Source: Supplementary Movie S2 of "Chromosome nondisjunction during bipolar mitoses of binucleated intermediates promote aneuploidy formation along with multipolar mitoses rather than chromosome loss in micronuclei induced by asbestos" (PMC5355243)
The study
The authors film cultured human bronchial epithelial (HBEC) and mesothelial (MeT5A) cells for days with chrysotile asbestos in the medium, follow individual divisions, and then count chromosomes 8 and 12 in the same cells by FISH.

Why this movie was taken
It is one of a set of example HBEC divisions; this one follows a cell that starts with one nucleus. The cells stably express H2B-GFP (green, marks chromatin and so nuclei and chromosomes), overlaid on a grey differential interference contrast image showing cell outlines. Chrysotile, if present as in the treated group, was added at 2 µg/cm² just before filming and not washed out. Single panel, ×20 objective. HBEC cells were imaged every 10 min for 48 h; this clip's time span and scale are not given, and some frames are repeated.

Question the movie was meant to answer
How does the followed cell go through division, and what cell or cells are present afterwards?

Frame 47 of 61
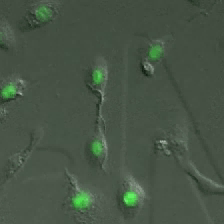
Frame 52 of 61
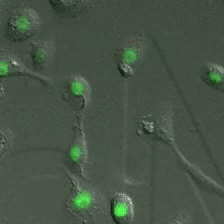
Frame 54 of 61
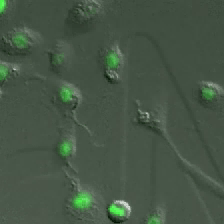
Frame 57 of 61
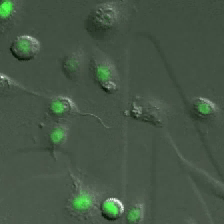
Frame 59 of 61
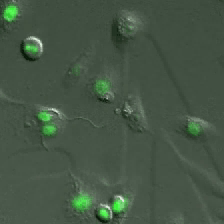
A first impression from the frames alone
The daughters rejoin with an approach that speeds up after the visible tie appears lost. The nuclei reach their largest spacing around frames 47-50, then close slowly (52), faster (54), much faster (57), and lie almost touching by 59 with no clear border between them. A released or passively recoiling elastic tether should move fastest at first and then slow. Acceleration after the visible strand has swung free suggests another drive: a thin unseen bridge shortening or widening, active crawling toward each other, or contraction of an already shared cytoplasm. A binucleate outcome after such wide separation would be regression (or fusion) well into interphase rather than prompt furrow failure. Overlap of two thin cells remains possible because the clip ends at once.

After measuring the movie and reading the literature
Divided cell rejoins after fibre-threaded bridge collapses
In one dividing cell, two daughters about 65 micrometres apart came back together with the gap closing faster at each 10-minute step until their nuclei nearly touched; the "tie" that swung free is very probably an asbestos fibre, and the source paper's own figure already shows this rejoining.

The test that would settle this, whether the daughters still share cytoplasm during the approach, cannot be run on this file. My substitute failed: gap texture in frame 54 is above empty background, but 9 of 19 other cell pairs score as high. What follows rests on one cell, apart from S3.

Seen. A bronchial epithelial cell divides, its daughters draw apart on a thin strand, and then they return. With repeats removed there are 25 images, at 10 min spacing that matches the Fig. 1A-b time stamps. Nuclear spacing falls 72, 70, 65, 54, 28 px, then about 13 px, when the nuclei nearly touch. The scratch does not move, so this is not drift. The speeding up is real in 1 of 1 pair, over four or five intervals.

Each nucleus moves no faster than many neighbours (9-16 px per interval; neighbours median 11.3, 90% 18.1). What changes is heading: from drifting in parallel, both turn inward, by 13.1 and 12.8 px at the peak. Closing by 26 px or more occurs in only 1 of 142 other pair steps, so chance wandering is a poor account and some coupling is likely. Whether that is a shrinking bridge or mutual crawling is untested.

The lost tie was very probably not a tie. The authors mark the strand as asbestos. Once free, it keeps a 49-55 px arm through three images and pivots; a membrane tether would retract.

The clip ends at contact. The paper's 4:10 panel, one image later, shows both nuclei in one hand-outlined cell. The bridge lasted about 190-200 min, near the top of the box for regressing bridges in Supplementary Fig. S2, so late but not exceptional. I favour regression of an uncut bridge (about 70%); abscission then re-fusion stays open (about 17%).

Other movies. S3 also rejoins, but fastest at first, so acceleration repeats in 0 of 1. S1 separates and stays apart.

Print. The source uses this cell as its example of cytokinesis failure. PMC4891019 describes chrysotile-treated daughters approaching and fusing hours later, some after the bridge seemed resolved; PMC3343085 reports regression 4.6-12 h after anaphase without fibres. Left over is the time course and the fibre swinging free, in one cell. A splint role for the fibre is possible but weak: closing began before release, and the daughters were only 36-40 px apart earlier with a strand present.

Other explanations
(1) Abscission, then re-fusion of separate daughters (about 17%). For: described after chrysotile in RPE-1/LC-HK2, where the bridge 'seemed to be resolved' before fusion (PMC4891019); gap texture cannot exclude it. Against: the authors score this cell as regression. (2) Two separate cells overlapping or touching (about 8%). For: clip ends at contact. Against: the 4:10 panel outlines one cell, but the outline is hand-drawn. (3) Fibre as a strut whose release lets the bridge collapse (about 6%, a variant of the main reading). For: 2-5 px closing per step before the strand swings free, 11-26 px after. Against: spacing was 36-40 px in frames 26-38 with a strand already in the bridge, and closing began before release. (4) Elastic recoil of the visible strand (under 3%): free arm keeps its length and closing does not slow until contact. (5) Artefact of repeats or drift (under 3%): even cadence matching the figure times.

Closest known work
PMC4891019 (opened at matched passages) is nearest: chrysotile, fibres in the bridge, about 20% of mitoses regress after 4-16 h, daughters approach and fuse, some after the bridge seemed resolved; some fibres are delivered to one daughter or released. Same agent and outcome; different cell lines and later. Left as new: only the closing time course and the fibre swinging free during the approach, in one cell. PMC4910772 (opened): 20 um carbon nanotubes bridge daughters and the furrow relaxes; faster, no wide separation reported in passages read. PMC3343085 (opened): furrow regression 4.6-12 h after anaphase with chromatin bridges, no fibres. PMC9730121 (opened): review of bridge tension and late regression. PMC5355243, the source (opened).

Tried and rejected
Rejected: drift (scratch fixed); uneven cadence; unusual cell speed; acceleration as a general feature (S3); the strand as a recoiling tether. Withdrawn after a control: faint gap texture as evidence of an uncut bridge; the measure sees the obvious strand (std 10-30) but 9 of 19 other pairs reach the frame 54 value. Narrowed after a control: 'ordinary motility explains the acceleration'; only 1 of 142 pair steps closes as fast. Limits: hand-picked strand ends, the frame 52 trace may leave the strand at its lower end, and neighbour links are automatic and unchecked.

